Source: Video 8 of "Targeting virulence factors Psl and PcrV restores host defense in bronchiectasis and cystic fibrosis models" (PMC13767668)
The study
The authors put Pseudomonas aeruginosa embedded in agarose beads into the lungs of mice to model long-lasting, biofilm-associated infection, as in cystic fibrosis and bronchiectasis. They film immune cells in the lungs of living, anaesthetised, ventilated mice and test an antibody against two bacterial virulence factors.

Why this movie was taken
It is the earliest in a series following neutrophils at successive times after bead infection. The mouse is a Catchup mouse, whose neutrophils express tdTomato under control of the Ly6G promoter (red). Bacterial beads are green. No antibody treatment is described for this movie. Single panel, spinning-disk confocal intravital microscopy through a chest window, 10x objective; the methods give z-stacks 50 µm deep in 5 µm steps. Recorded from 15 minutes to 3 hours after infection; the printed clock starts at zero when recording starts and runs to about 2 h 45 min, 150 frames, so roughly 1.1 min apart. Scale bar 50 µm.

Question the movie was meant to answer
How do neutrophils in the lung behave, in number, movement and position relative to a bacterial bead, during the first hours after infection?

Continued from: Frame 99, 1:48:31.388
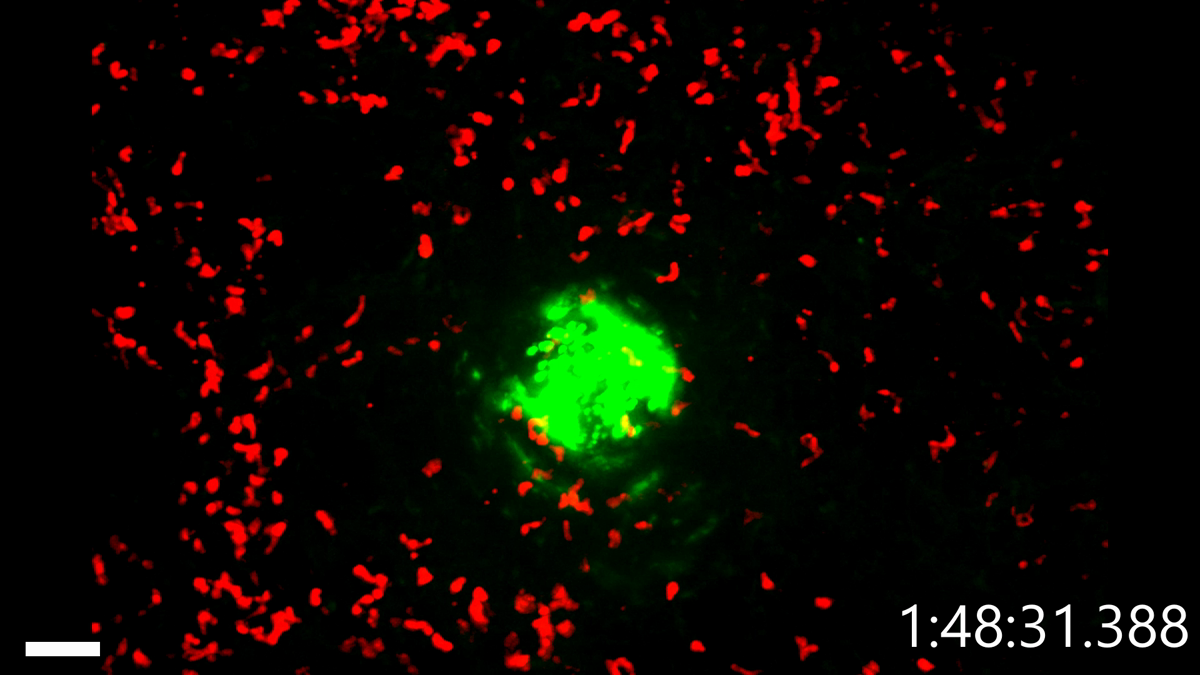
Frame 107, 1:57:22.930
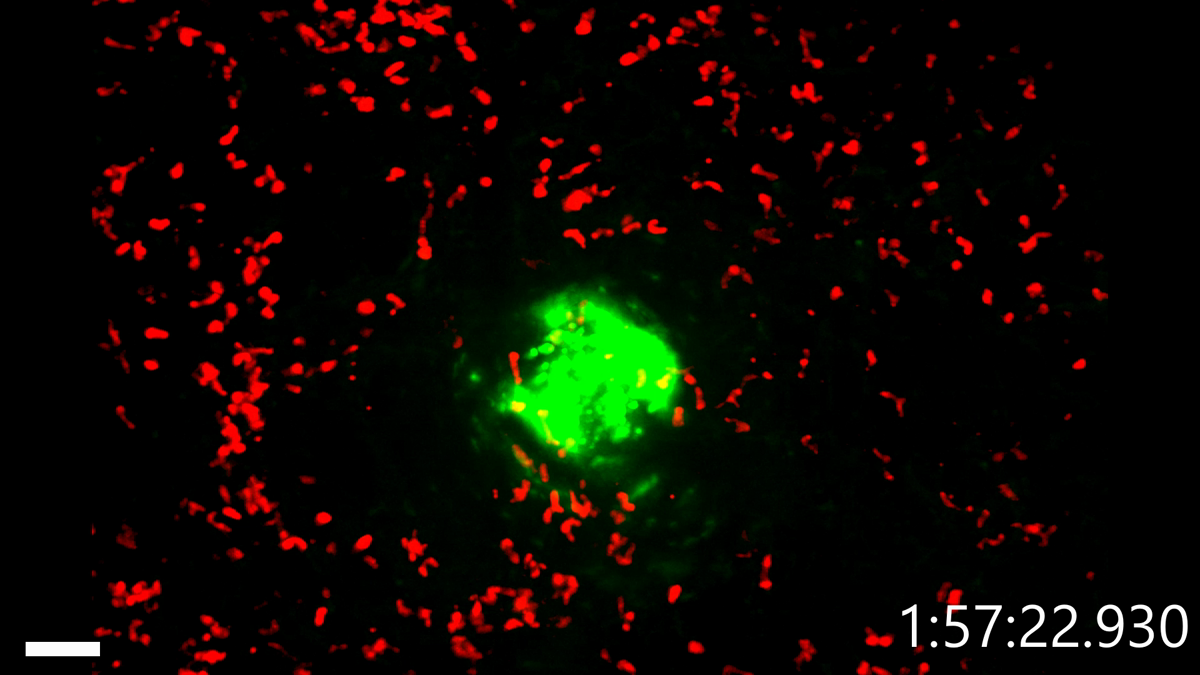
Neutrophils now build up modestly but persistently just below the bead. From about 1:52 onward, several elongated tdTomato-positive cells occupy the tissue beneath its lower tip, some pointing toward it, and by the end they form a loose group. This favours local retention or weak attraction over chance passage, although aligned capillaries could orient cells similarly. A thin neutrophil also lies along the bead's left rim, and the right-edge contact is still unbroken after about 35 minutes, with further cells gathering beside it near 1:54. There is still no packed swarm or clear bacterial loss.

On the far flank, neutrophils pack into a dense clump roughly 55 µm long near 1:56, then loosen into a chain about a minute later. Such a narrow, brief aggregate is more like a jam in a small vessel than LTB4 swarming. A small branched group nearer the bead's side instead stays put throughout, and the group above and to the right disperses.

The track across the near-empty zone empties at its bead end. Tiny tdTomato-positive dots remain near its flank end for over three minutes, possibly fragments shed by neutrophils.

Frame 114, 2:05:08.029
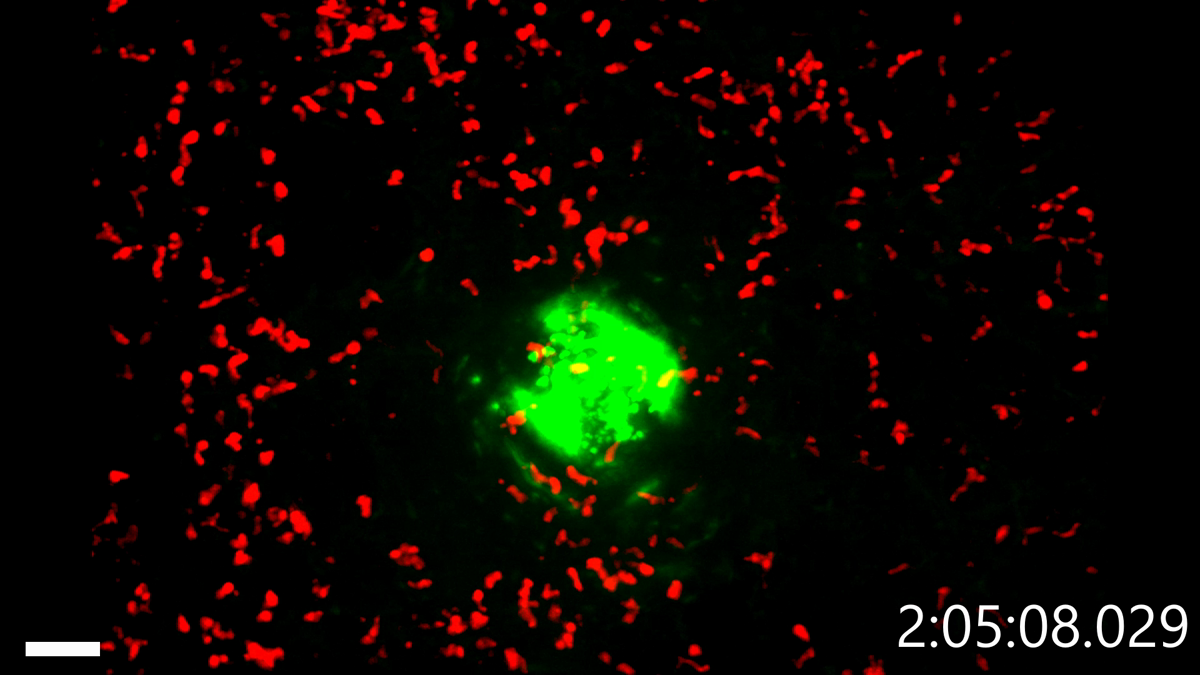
Neutrophils now hold positions at several places on the bead, with cells both above and below it, so local retention is strengthening, though no swarm has formed. A tdTomato-positive cell, or close successors, stays at the upper left rim from about 1:58, beside small rounded bacterial clumps, and overlaps them by 2:04. At the right edge, contact continues unbroken, now for over 40 minutes, and a short file of neutrophils extends outward from it. Another reaches the lower left edge in the last minute or so. The loose group below persists, some cells now nearer the rim, and from about 2:01 others collect just above it. Weak chemoattraction or adhesion could explain this, but depth is unresolved, uptake is not shown, and the bacterial signal is not clearly reduced.

The far-flank column breaks up, and a clump farther down also loosens within minutes, again like capillary crowding. A rounded neutrophil above the track has kept its place since about 0:20 and the small branched group also stays put, as if lodged; such residence far exceeds the traffic around them. The track's bead end refills with thin or bent cells, so it had emptied only briefly. The tiny dots near its flank end remain fixed, consistent with adherent neutrophil fragments.

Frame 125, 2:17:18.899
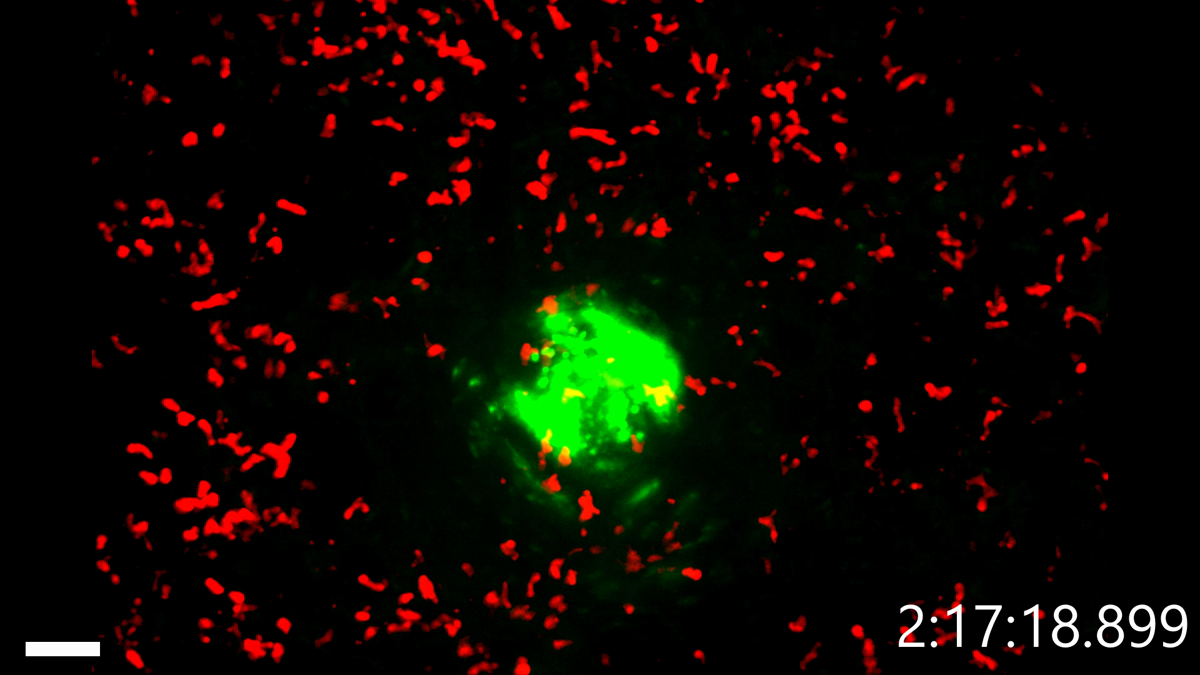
Neutrophils keep hold of the bead, but local retention is moving to its rim rather than growing into a swarm. TdTomato signal persists at the upper left rim beside the bacterial clumps. At the right edge the contact, now about 55 minutes old, thickens inward over the bead while a short file still leads out from it, so neutrophils may be reaching this spot along another narrow route. By the end, signal also marks the top and several points on the lower rim. Meanwhile, the loose group below and the denser band beyond it thin out. Some of those cells may have climbed onto the bead, but others must have dispersed or left the imaged depth, so the gain below was not durable.

On the far flank, one patch stays crowded for about 12 minutes although its members keep rearranging, and a branched clump joins it at the end. That fits repeated trapping in the same capillaries. A neutrophil nearer the bead holds its place, then lengthens, perhaps about to move off. Above the track, other cells string along a curved line, probably an alveolar wall. At the track's bead end, a thin, bent cell lingers about ten minutes before a fuller one appears there, through arrival or a shape change. Bacterial loss is still not evident.

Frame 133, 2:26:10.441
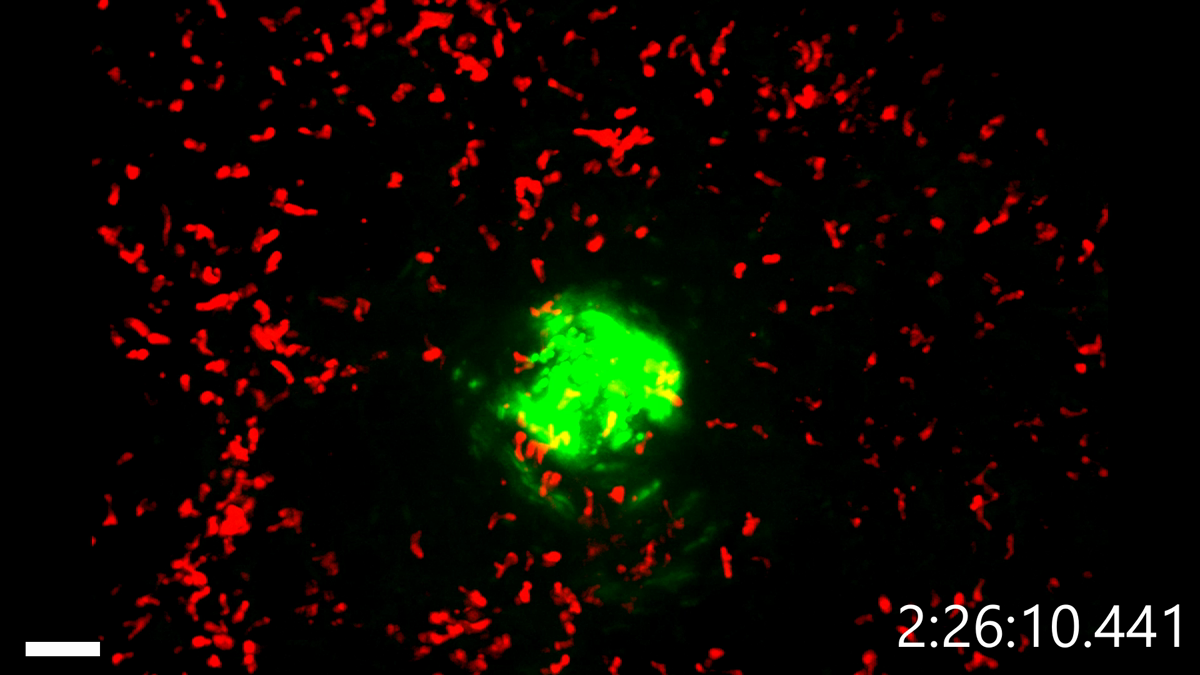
Neutrophils are gaining a firmer hold on the bead's lower-left side, the clearest rim accumulation so far, while most others keep circulating through the tissue. From about 2:20 tdTomato-positive cells collect there, and by the end several bent cells line that rim or overlap the bacteria. Signal also persists at the right edge and upper left. Local chemoattractant or adhesion to the gel could hold them, but the group remains small and loose, and bacterial loss is not evident.

On the far flank, the crowded patch empties by about 2:20, then cells refill it and form a dense column along the near-empty zone by 2:26. This fits repeated capillary trapping, and one elongated cell stays lodged nearby throughout. The track's flank end refills too. At its bead end, thin and fuller profiles alternate within minutes, so other cells may be passing a lodged one, or it may be changing shape or depth. About 100 µm above the bead, neutrophils bunch into a branched clump that may prove equally brief.

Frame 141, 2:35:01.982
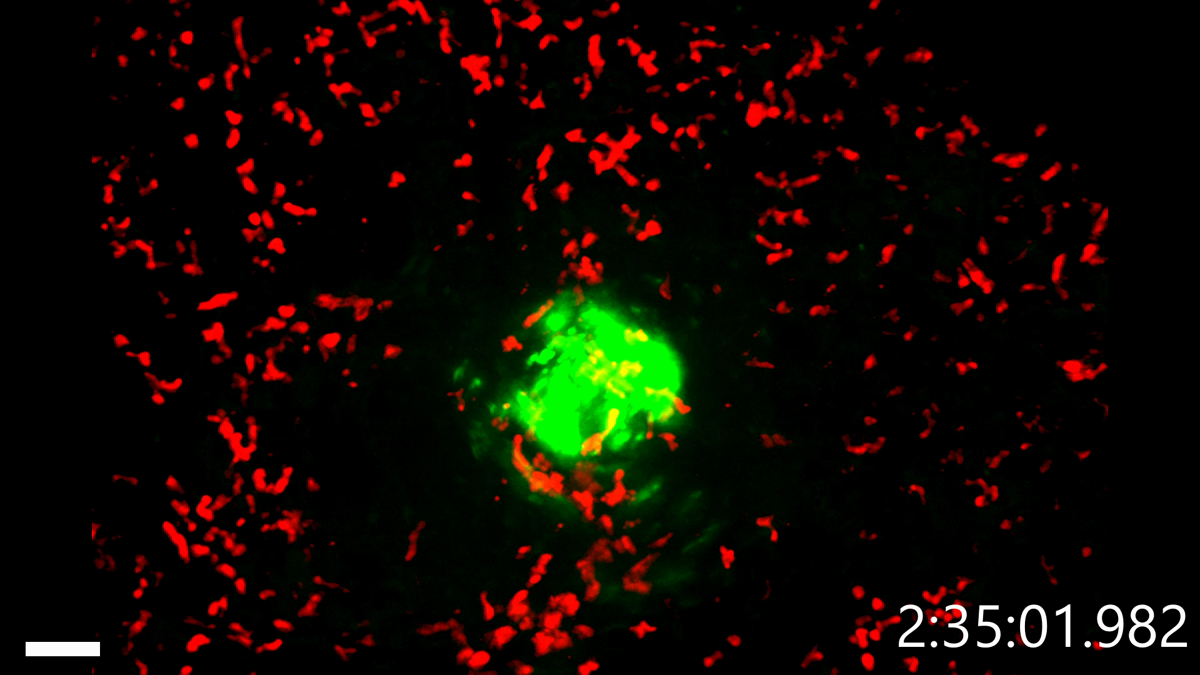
Neutrophils are turning their loose hold on the bead into a more continuous cuff along its lower side. From about 2:29, tdTomato-positive cells thicken beneath the bead, and by 2:34 to 2:35 elongated cells form a curved, nearly continuous band just outside its lower-left rim, trailing into denser groups farther below. Over the bead itself, signal grows by about half and spreads as many elongated cells toward its right side. Numbers in the tissue, level for over an hour, rise again, most steeply near the bead, so this is local gathering more than a general influx. Chemoattractant, adhesion or neutrophil-to-neutrophil signalling could be retaining them, though vessels curving round the bead could give the band its shape and a small depth shift could add cells. This is the strongest sign of swarm onset so far, but the cuff remains one-sided and loosely packed. A smaller group also reaches the top, while the clump farther above rearranges rather than vanishing.

At the flecks beside the bead, a thin neutrophil gives way to a small branched tdTomato profile, perhaps a stretched or fragmenting cell; uptake is not shown. The rounded neutrophil lodged above the track since about 0:20 fades or leaves by 2:34. On the far flank, the dense column breaks up within minutes and re-gathers only briefly lower down. Bacterial signal shows no clear loss.

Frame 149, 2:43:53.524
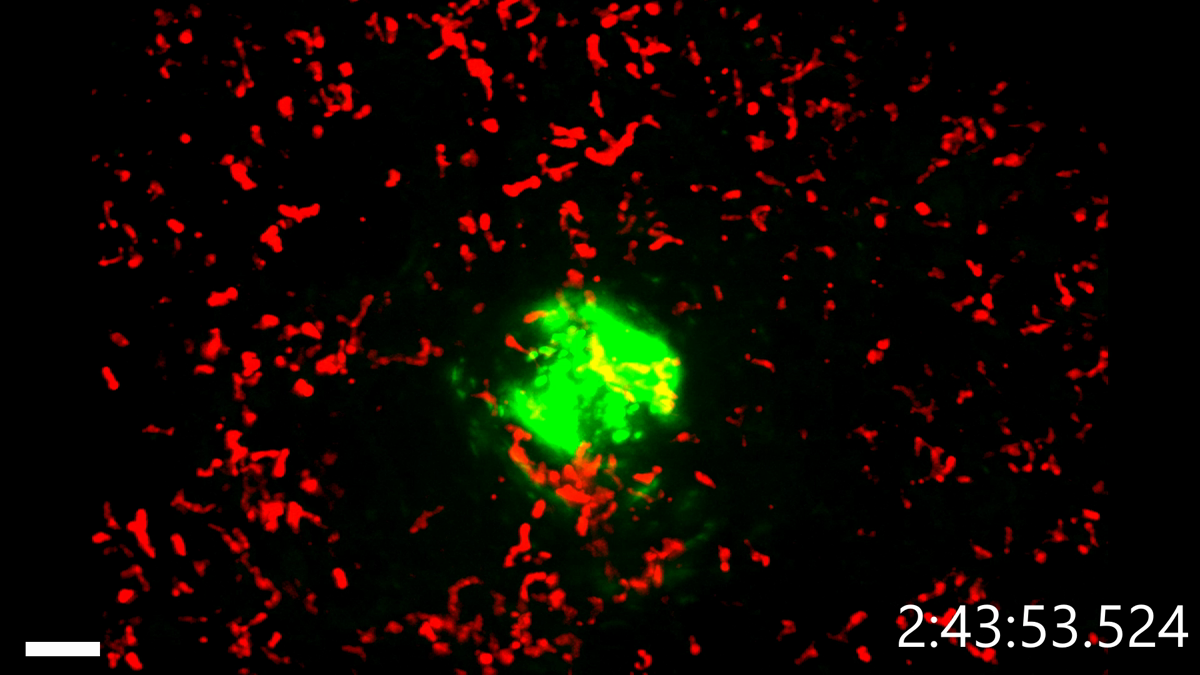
Neutrophils are now holding the cuff beneath the bead rather than passing through it. The curved band at the lower-left rim lasts throughout, and tissue up to about 60 µm below the bead fills further, although the cells under the lower tip keep rearranging. Flank jams usually dissolved within minutes, so the band's persistence favours retention by chemoattractant, adhesion or local LTB4 relay, although a curving vessel could still shape it. Neutrophils close to the bead are now about 1.7 times denser than in distant tissue, the reverse of the first two hours, when they were mostly sparser there.

Two neutrophils keep their places at the upper-left rim, one stretching toward the bacterial clumps. TdTomato overlap with the bead peaks near 2:38 at almost a fifth of its area, then joins into a streak toward the right edge. Uptake remains unproven, and bacterial signal shows no clear loss. Along the track, separate cells come together into a connected file some 45 µm long near the bead, longer than one neutrophil, while a ragged cell at the flecks stays lodged.

About three hours after infection, abundant neutrophils therefore still mostly patrol or lodge in the tissue. Only a small, one-sided accumulation has become durable, at most an early swarm.

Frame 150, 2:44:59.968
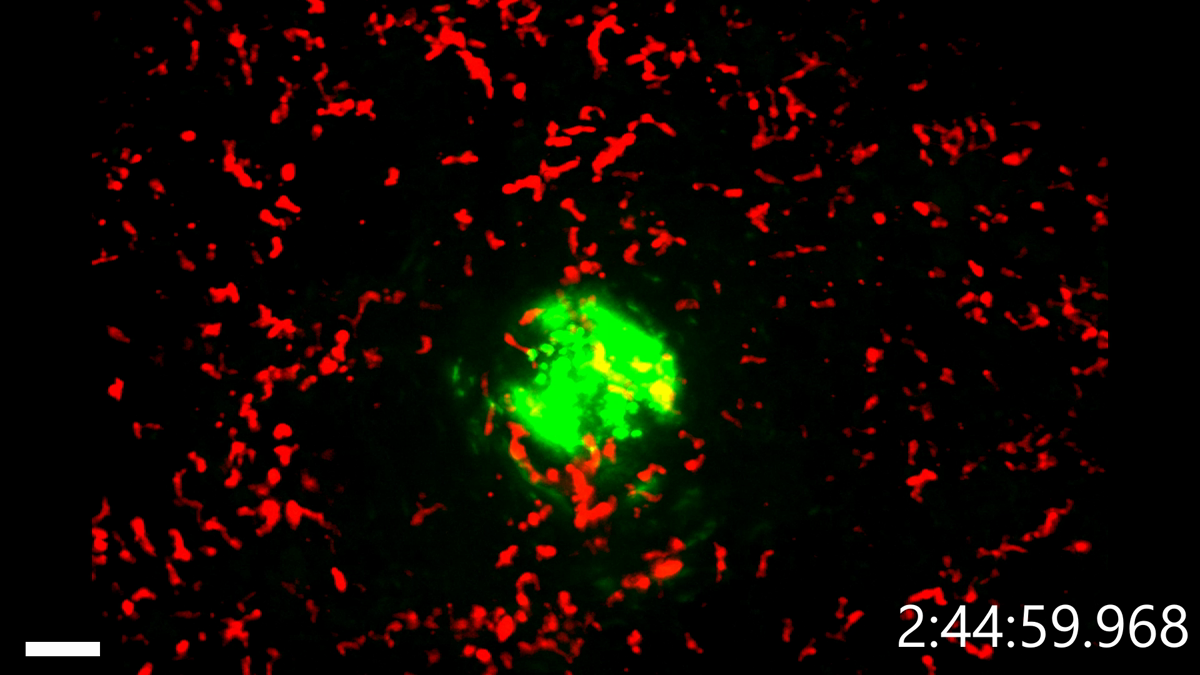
Over the last minute, neutrophils keep their hold on the bead's lower-left rim, while the pack under the lower tip rearranges. The bent tdTomato-positive cells along that rim stay in place, but beneath the tip they separate into a narrower column with gaps, without any fall in how much of the tissue they cover. The rim cells look durable, whereas those below still exchange places within a minute, although a small depth shift could contribute.

The two upper-left neutrophils also stay, one still stretched to the bacterial clumps, which suggests adhesion or sustained probing without showing uptake. The streak over the bead breaks into patches, brightest at its right edge.

Along the track, the file splits: one curved cell remains at its bead end, with separate cells behind it toward the flank. This suggests neighbours moving or rounding up independently rather than one long neutrophil. Flank neutrophils rearrange again. The recording ends with a partial cuff, no full swarm and no clear bacterial loss.

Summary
The lung meets a bead too large to engulf by gathering neutrophils in its tissue, then holding some at the bead. At clock zero, about 15 minutes after infection, Ly6G-tdTomato neutrophils are sparse and few touch the bead. Their coverage of the tissue climbs steadily, to 1.5 times the start by 0:21, twice by 0:42 and three times by about 1:06, then stays level until about 2:25. Activated capillaries trapping circulating cells could explain this, but vessels are unlabelled.

Most neutrophils crawl, pause or pass on, while flank groups form and dissolve within minutes, more like capillary crowding than sustained LTB4-driven swarming. From about 0:25, cells also use a narrow track across the near-empty zone beside the bead, briefly as a full file near 1:28.

Contact becomes durable in stages. The bead's right edge stays occupied from about 1:23 to beyond 2:20, by one cell or close successors. A loose group below from 1:52 thins by 2:17, but the rim then fills, forming a lower-left cuff by 2:35 that lasts to 2:45. Numbers rise again in these last 20 minutes, most steeply within 60 µm of the bead. This could be swarm onset, but the cuff stays one-sided and loose. Bacterial signal shows no clear loss, although it is too saturated to reveal modest killing.

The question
Number: neutrophil coverage rises threefold by about 1:06 and just over fourfold by 2:44.

Movement: fewer than half of the neutrophil-positive spots stay occupied one frame (about a minute) later, and about a quarter after five minutes. A minority stay lodged; one rounded cell keeps its place for over two hours.

Position: within 20 µm of the bead, neutrophils are mostly sparser than in distant tissue, about half as dense for much of the first two hours. They match it near 2:18 and end about 1.7 times denser.

The movie therefore shows early accumulation in the tissue and late, local gathering at the bead, without a full swarm. In the paper's next movie, from 3 to 6 hours in another field, neutrophils pack densely around a bead within about an hour, so the late cuff here is plausibly the start of that process. This movie does not settle whether cells are inside vessels, truly touch the bead or engulf bacteria. With one bead and no sterile-bead control, it cannot attribute the response to infection.

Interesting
Neutrophils largely avoid the tissue just below the track on the bead's left, yet reuse the track for more than two hours. The bead may block local perfusion, or the gap may be airspace. I am confident of the pattern, not its cause. Labelling plasma, endothelium and epithelium, with sterile-bead controls, would test this.

The late cuff forms on the side where bacterial-channel streaks and flecks already lie outside the bead. Bacteria or their products escaping there could direct retention, but the streaks may be autofluorescence and a curved vessel could shape the cuff. My confidence is low to moderate. Bacteria-specific staining, vessel labelling and LTB4-receptor blockade would help.

At the right edge, neutrophil contact lasts about an hour without a visible swarm growing around it, although a short file later leads to the spot. One sustained contact may therefore be too weak to start a relay, or the cell may simply be lodged in a vessel that meets the bead. I am confident that the spot stays occupied, not that one cell stays. Photoconverting single neutrophils, with vessel labelling, would distinguish one resident from a succession.

